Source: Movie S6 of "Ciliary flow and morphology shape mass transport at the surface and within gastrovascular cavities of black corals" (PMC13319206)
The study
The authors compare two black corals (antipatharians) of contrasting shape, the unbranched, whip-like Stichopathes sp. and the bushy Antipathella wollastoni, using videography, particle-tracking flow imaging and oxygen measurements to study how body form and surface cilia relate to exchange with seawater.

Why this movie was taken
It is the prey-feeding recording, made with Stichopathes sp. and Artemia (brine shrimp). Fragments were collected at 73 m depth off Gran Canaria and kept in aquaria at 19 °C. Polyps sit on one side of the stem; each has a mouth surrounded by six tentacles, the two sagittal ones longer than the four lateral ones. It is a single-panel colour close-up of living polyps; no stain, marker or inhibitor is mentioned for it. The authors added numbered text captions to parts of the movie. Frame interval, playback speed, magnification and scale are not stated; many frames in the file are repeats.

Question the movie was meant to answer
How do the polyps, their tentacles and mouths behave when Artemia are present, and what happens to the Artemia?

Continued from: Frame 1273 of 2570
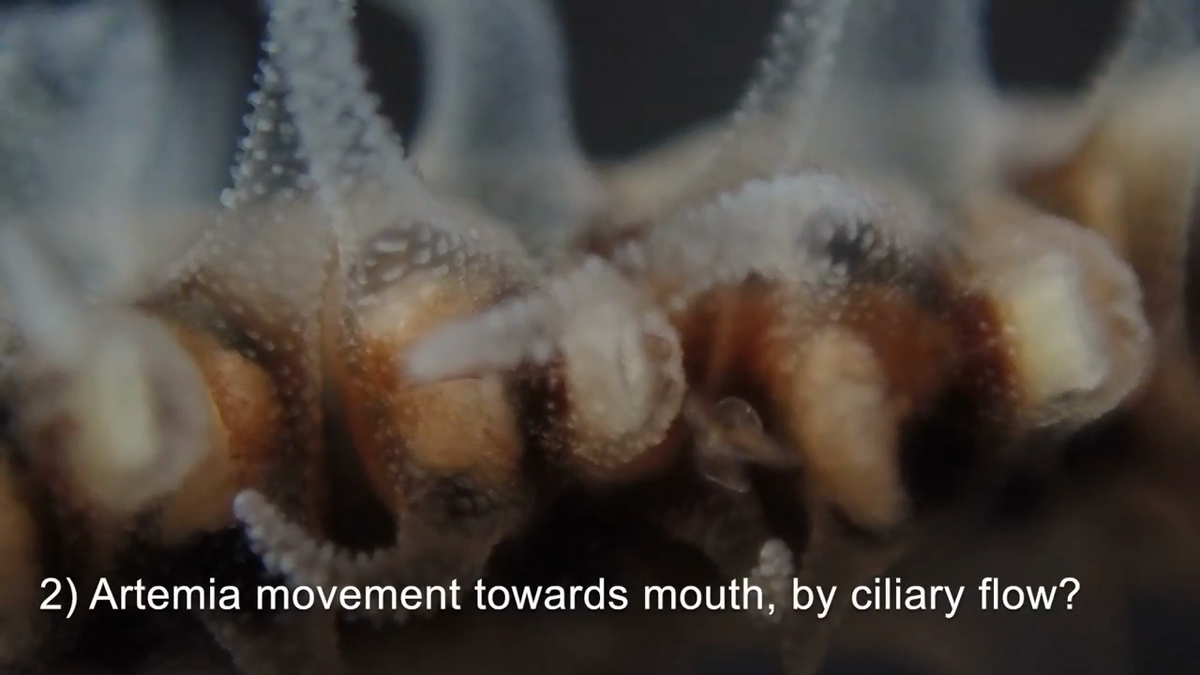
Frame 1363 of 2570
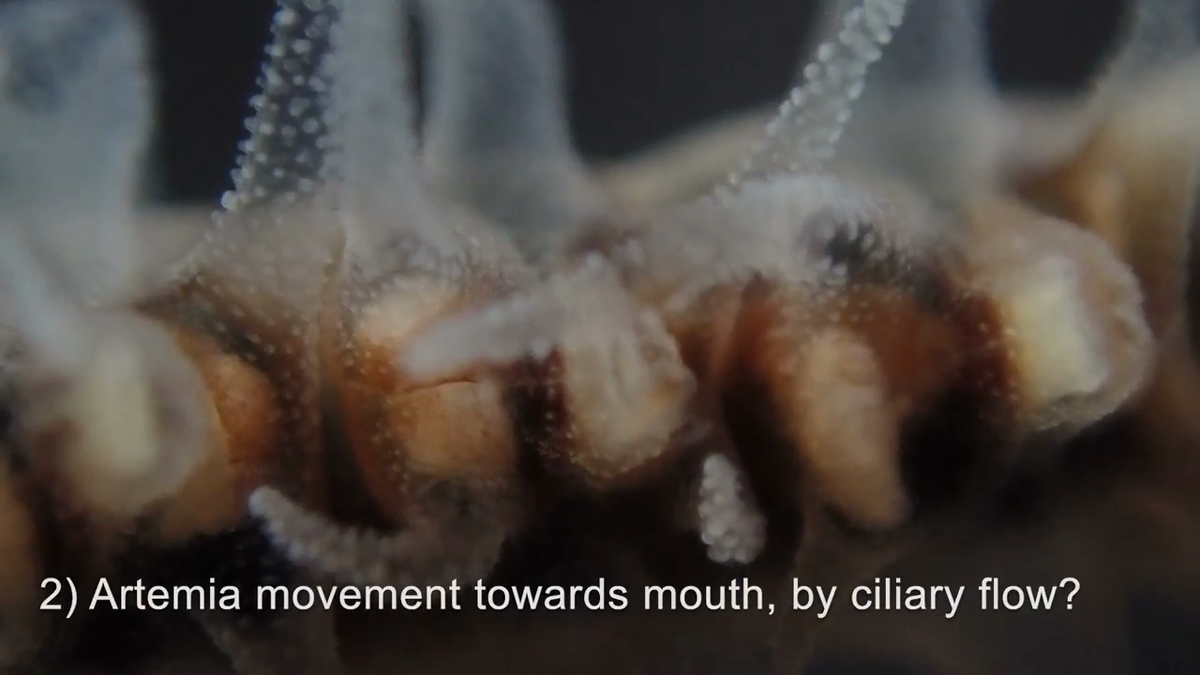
The central polyp has received the Artemia on its oral cone and may be starting to take it in. The prey closes the remaining gap, folds against the cone's flank on the side facing the neighbour, and its tail end swings over onto the cone. Its golden streak then lies across the lower part of the cone's face and stays visible there to the end of the interval, while a translucent wisp of it hangs below the rim. The cone meanwhile draws out toward that spot and its lip slit becomes less distinct among several ridges, as expected if muscle in the cone wall is reshaping the lips around food. No open mouth is seen.

The knotted tentacle keeps sinking until the prey reaches the cone, then rises quickly beneath it, by roughly three quarters of the cone's width. It therefore didn't push the prey there, which keeps ciliary transport plausible, though the animal's own movement, the cone's reach or an unseen strand could have carried the final step. The late rise may be a fresh response by the tentacle, or it may be pulled by a remaining thread. The neighbour's mouth shows no comparable change.

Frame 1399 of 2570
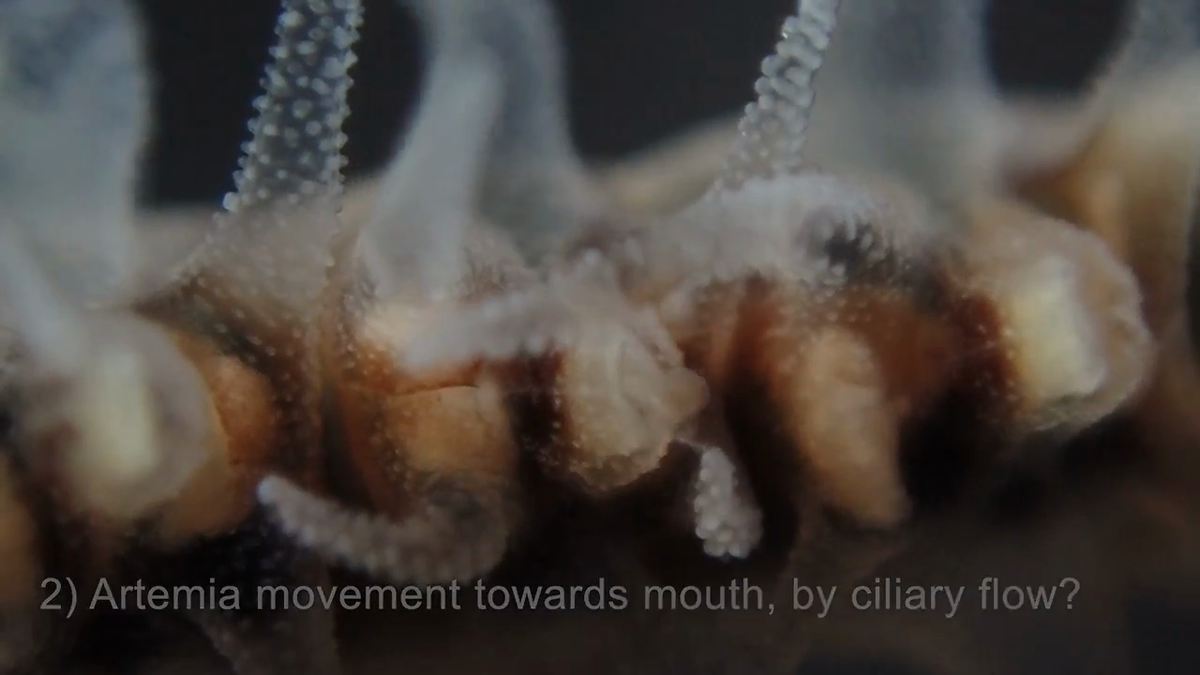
The central polyp is keeping hold of the food and probably working its lips around it. The edge of its oral cone facing the neighbour pushes out early into a blunt, golden-tinged point. The golden streak first runs down to the lower rim, then gathers into that point, while grooves and ridges deepen across the cone's face. Muscle in the cone wall could be wrapping lip tissue around the Artemia, and the prey could be pressing the wall outward. No open mouth or prey passing inside is visible, so swallowing remains an inference.

From early in the interval a fine pale strand joins the cone's lower edge to the tip of the knotted tentacle, faint at first and clearer by the middle, where the translucent wisp hung before. It could be a prey appendage, mucus, stretched tentacle tissue or discharged nematocyst threads; its place favours the first two. It links tentacle and food again, but only after the prey had reached the cone, so it does not explain the earlier approach. The tentacle across the cone stays nearly still, whereas a tall tentacle behind it bends steadily without reaching the food, probably spontaneously.

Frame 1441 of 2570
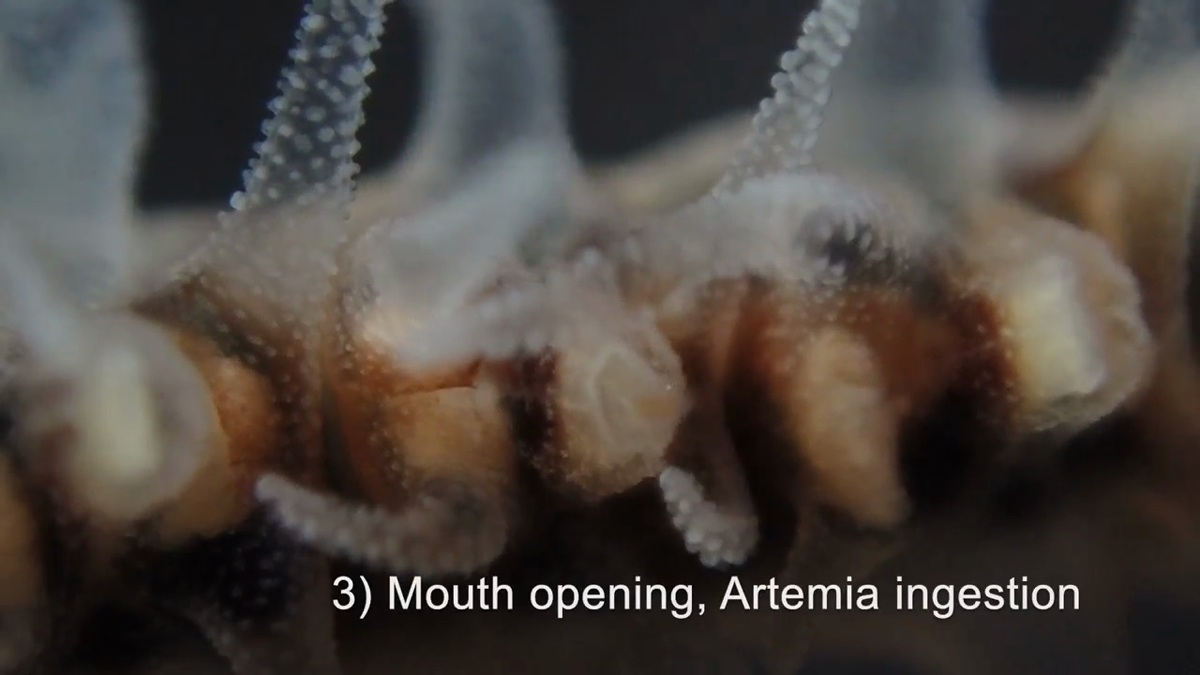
The central polyp is now opening its mouth around the Artemia. The golden-tinged point at the edge of the oral cone draws in steadily until the cone is rounded again, and the prey's golden part ends up inside its outline as a short bar. At the same time a curved lip margin becomes distinct on the far side of the bar, framing a broad, shallow recess with a shadowed inner edge. This is the start of the gape announced by the authors' new caption. A small translucent nub still projects beyond the rim in line with the bar, so the animal is probably half in and half out. The cone also turns its face back toward us, which adds to the bar's inward shift.

The knotted tentacle swings over until its tip meets or nearly meets the cone's lower rim, as the pale strand between them shortens. The tentacle could be bending by its own muscle, or the strand could be drawing it in as the prey is taken; this favours a real link. The neighbour's mouth still doesn't respond.

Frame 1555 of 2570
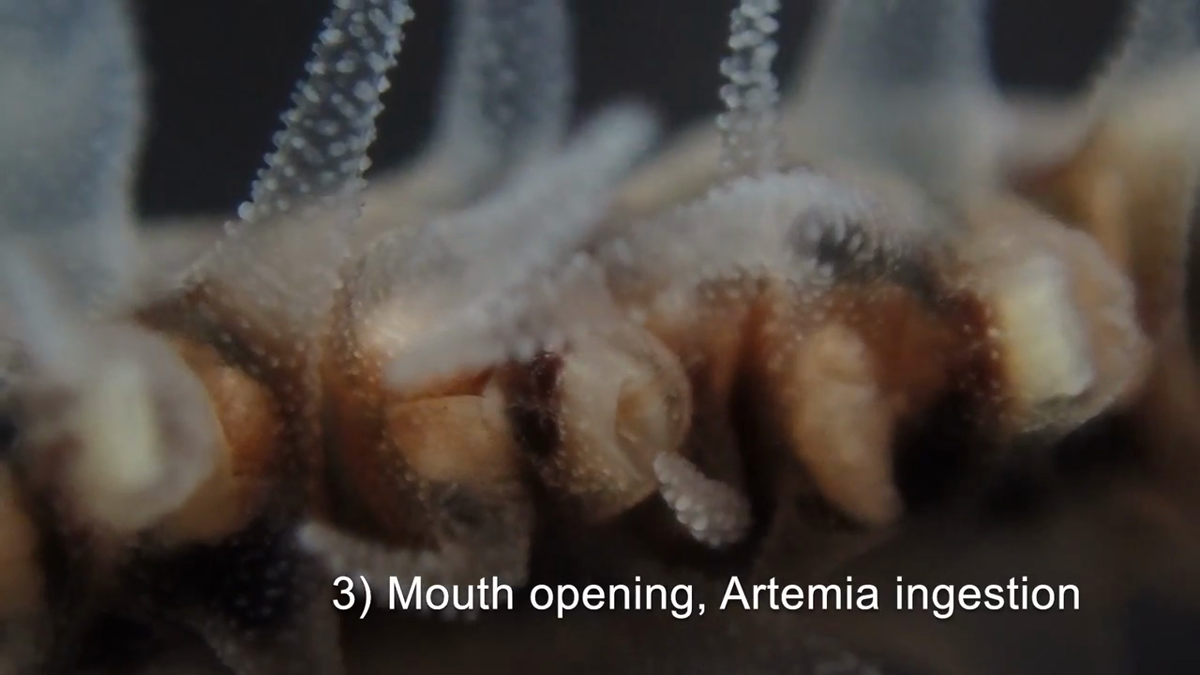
The central polyp holds its mouth open and takes the food further in. Early in the interval the recess is at its widest, spanning much of the oral cone, with the golden bar lying across it. The bar then tilts and slides toward the middle while the lips draw in around it, leaving a smaller oval by the end. Relaxation of ring muscle, with radial muscle pulling the lips apart, would open the mouth this way; renewed ring contraction would close it on the prey. From the middle of the interval a thin pale rod sticks out past the cone's edge facing the neighbour, roughly in line with the bar as seen through the translucent lip. It is probably part of the Artemia still outside, so ingestion is under way but incomplete, though exposed pharynx lining could add to the golden colour.

The knotted tentacle straightens slightly and lifts its tip onto the cone's lower rim, consistent with delivering its catch or being drawn in by the strand. Meanwhile a tentacle above the cone extends away from the mouth, fastest at the end, and the curled lower one droops, so most tentacles aren't helping with ingestion.

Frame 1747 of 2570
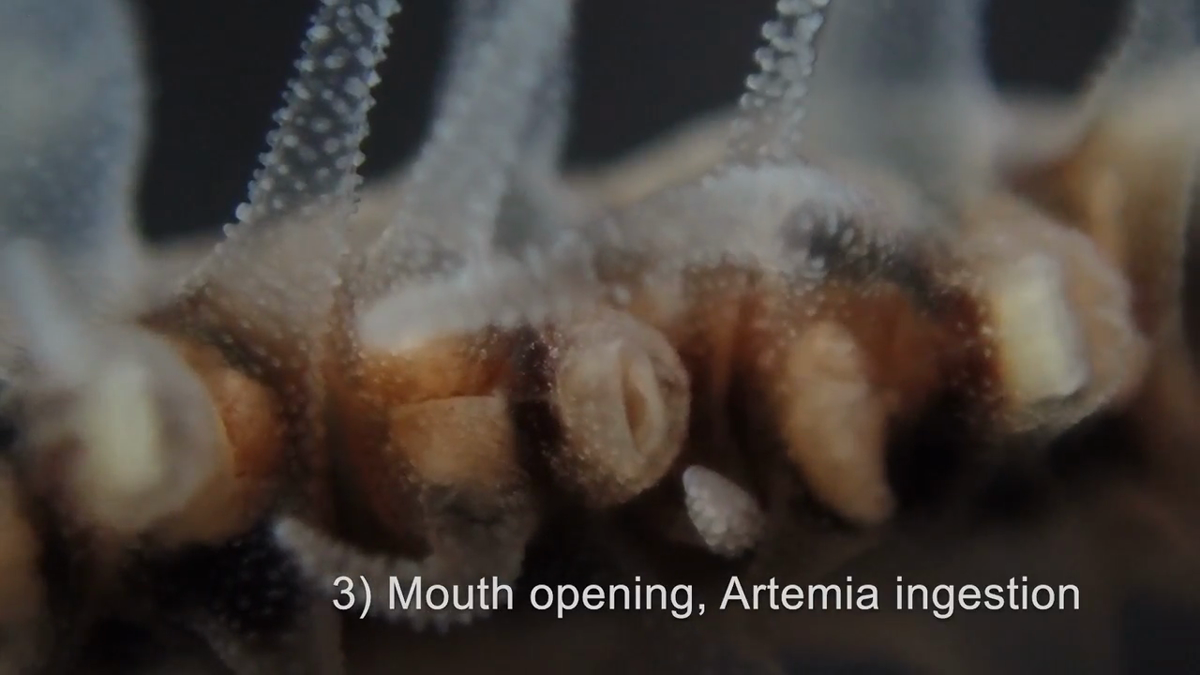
The central polyp has probably taken the Artemia past its lips, and the tentacle has let go. The oval recess in its oral cone becomes a clean, almond-shaped slit framed by a smooth lip ring. The golden bar fades from the opening and the thin rod outside the rim is no longer seen, as expected if the rest of the animal was drawn in. That step falls while the cone is out of focus, so the passage itself is not witnessed. The mouth stays slightly parted rather than sealing. If prey is inside, cilia and muscle of the pharynx would be carrying it toward the gastric cavity, but no bolus or swelling is seen moving inward. The slit still has a tan lining, so some of the golden colour read as prey may have been pharynx wall.

The knotted tentacle keeps its tip at the cone's rim for most of the interval, then separates late, leaving a clear gap and no visible strand. This fits release of a tether once food is inside, though the tentacle remains contracted. The tentacle above the cone lengthens and swings upright, probably resuming its fishing posture, while the neighbour's mouth stays unresponsive.

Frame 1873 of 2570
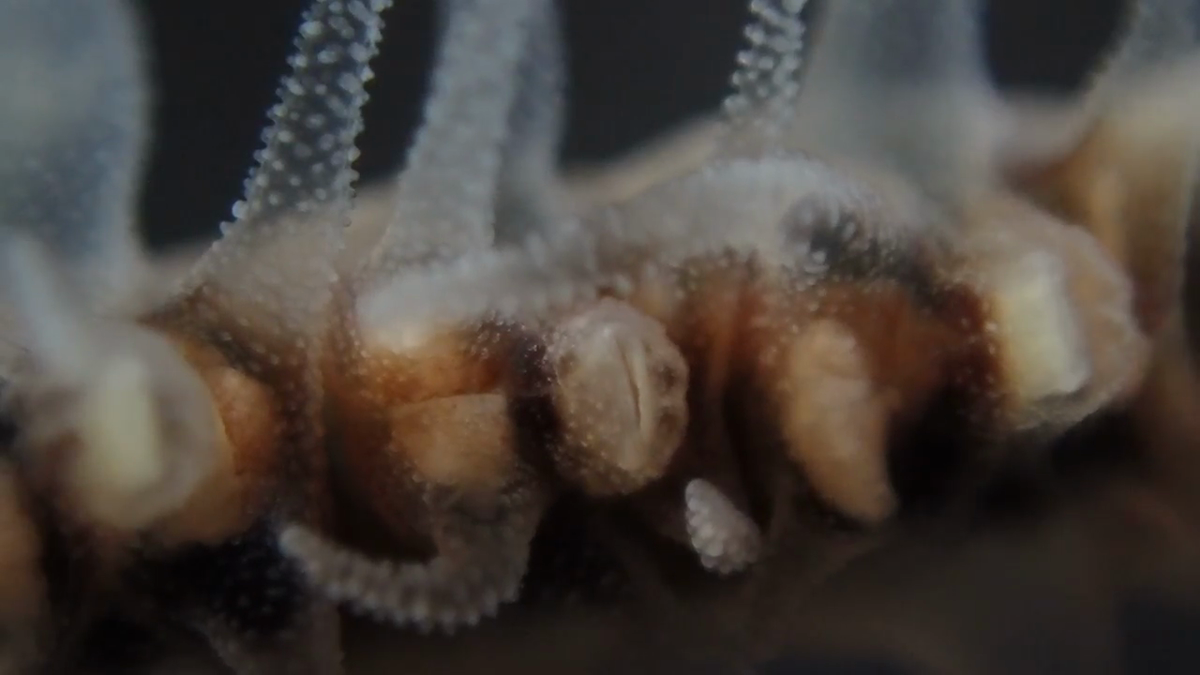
The central polyp is closing its mouth behind the meal. The almond-shaped opening in the oral cone narrows steadily to a thin, slightly curved slit as the lips come together and the tan lining disappears from view. Contraction of ring muscle around the mouth, with radial muscle relaxing, would explain this. Sealing would keep food and digestive enzymes inside while pharyngeal cilia and muscle move the prey inward. No prey is left outside and none is spat out, which supports ingestion, although passage into the gastric cavity remains unseen.

Small dark hollows become clearer in the cone wall on the side facing the neighbour. Similar hollows showed in this wall before the prey reached the mouth, so they are probably folds or pockets of the lip tissue that return as it tightens, rather than parts of the Artemia showing through.

The knotted tentacle sinks slightly farther from the cone with no visible strand, consistent with release, but stays short and crowded, so its recovery lags behind mouth closure. The other tentacles and the neighbour's mouth hardly change.

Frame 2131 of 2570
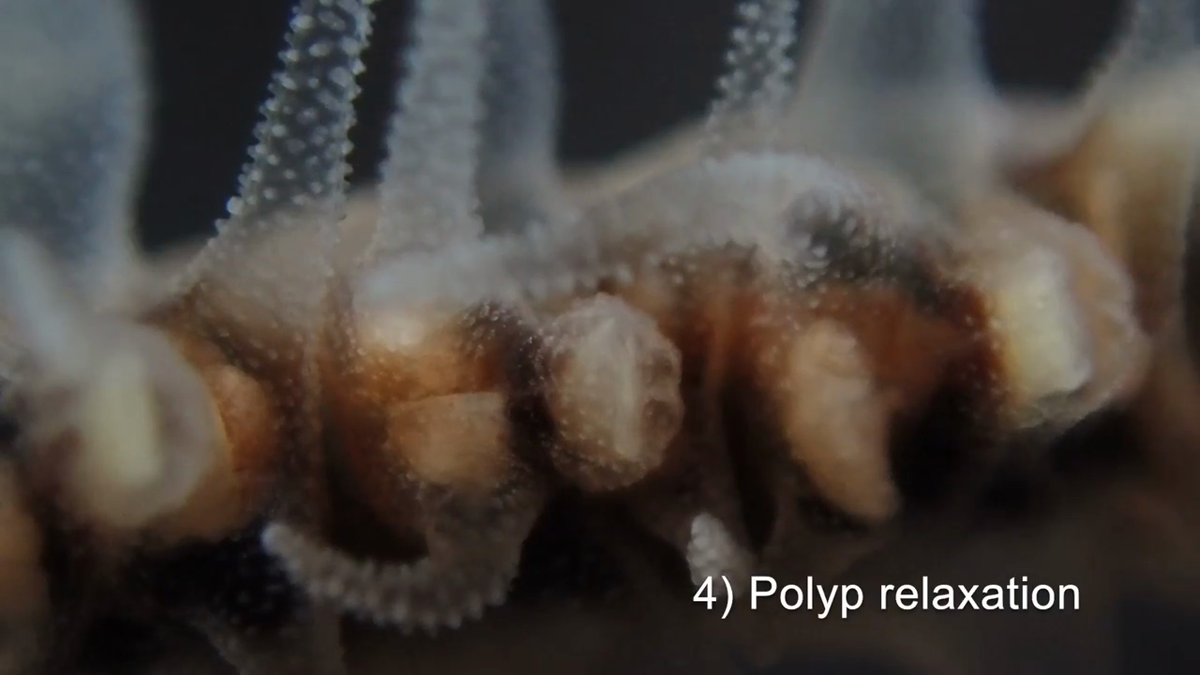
The central polyp is moving out of its feeding response, mouth first. The last thin slit in its oral cone closes to a faint seam between pale lip folds by about the middle of the interval, then stays shut. The cone also turns slightly, which may hide part of the seam. A lasting seal fits retained food, with ring muscle probably holding the lips together while pharyngeal cilia and digestion work unseen.

The hollows facing the neighbour become rounded and rimmed, which further favours folds of the lip wall over prey showing through.

The authors caption this stage "polyp relaxation", but it is only partial here. The knotted tentacle sinks gradually from the mouth, as expected when the contraction that raised it eases, yet its visible tip remains short and crowded with bumps. The curled tentacle opens slightly, while the neighbour barely changes. Recovery of a fishing posture is therefore slower than capture.

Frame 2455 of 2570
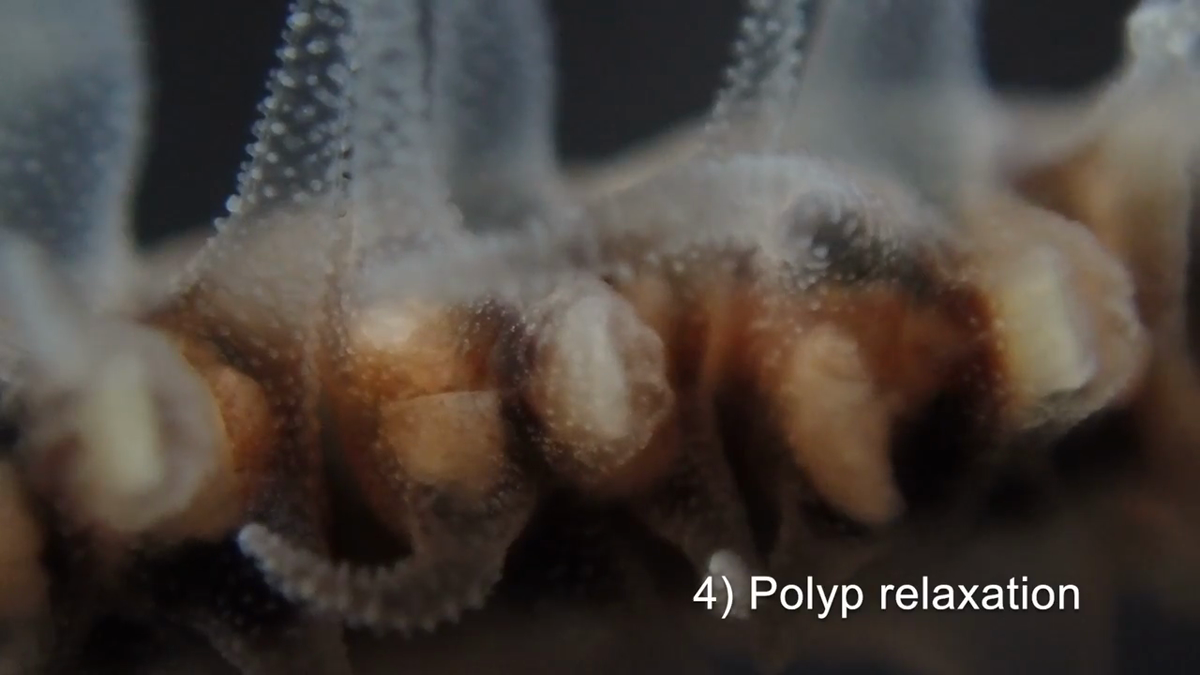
The central polyp is easing back toward its resting posture slowly, with its mouth still sealed. The faint seam in its oral cone gives way gradually to a broad pale band, like the bands in the closed mouths on either side and the thick pale lips it had before feeding. The lip folds are probably settling together as the cone's muscle tone evens out, although the cone's slight turn toward the side away from the neighbour also changes our view. Nothing is spat out, which fits retained food, but digestion remains unseen.

The hollows facing the neighbour soften but persist, so they still look more like lip puckers than prey.

The knotted tentacle sinks further until little more than its blunt tip shows, so its contraction may be easing, but re-extension can't be judged. The curled tentacle opens a little more, and the upright one above leans gradually away from the mouth. Late on, a distant tentacle's bumpy tip comes into view, probably through an independent bend or shortening. Relaxation thus proceeds tentacle by tentacle and is incomplete.

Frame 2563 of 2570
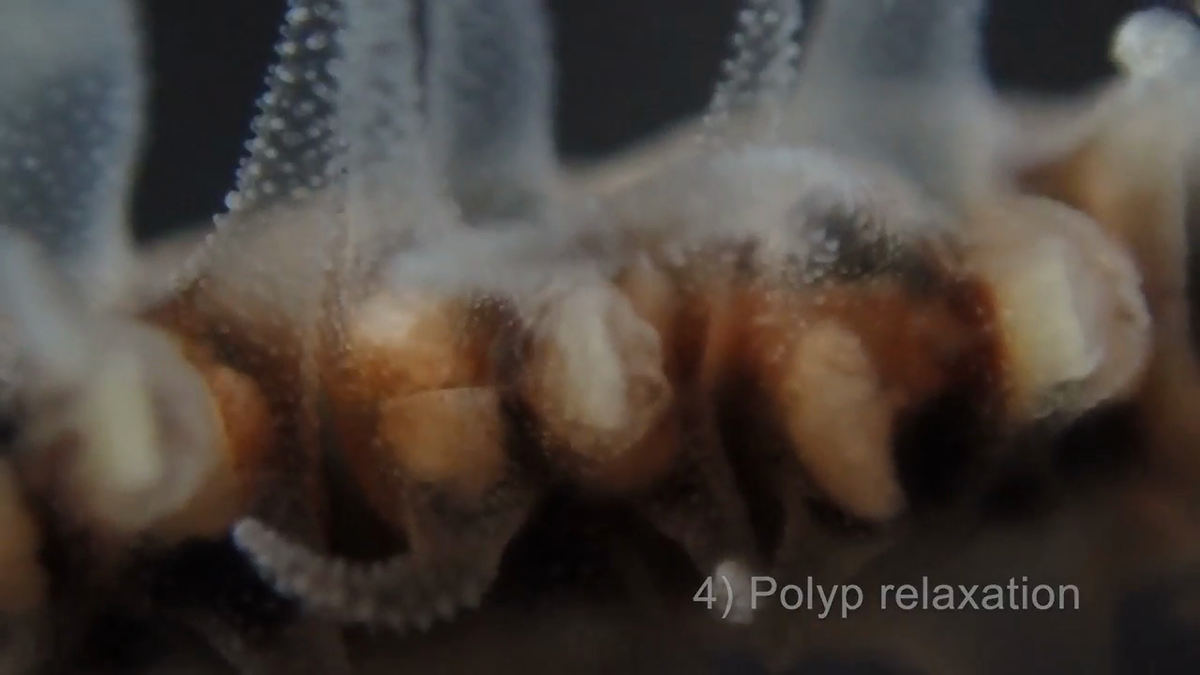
The central polyp holds its sealed, post-feeding state, and the colony hardly changes before the recording ends. Its lips stay pressed into a broad pale band and nothing is spat out, so retained food remains the best reading, though passage into the gastric cavity and digestion were never seen. The hollows in the lip wall persist on the side facing the neighbour, and softer focus makes fine detail there unreliable.

The tentacle that made the catch still shows only its blunt tip below the mouth, and the curled tentacle stays curled. Full relaxation is therefore not reached here, probably because tentacle muscle regains its resting length slowly. Only the distant tentacle clearly moves, its bumpy tip sinking gradually further into view, probably by its own bending or shortening.

Overall, the movie supports local capture, turning of the mouth and probable ingestion by one polyp with a neighbour's involvement; cilia remain a plausible but unproven carrier of the prey.

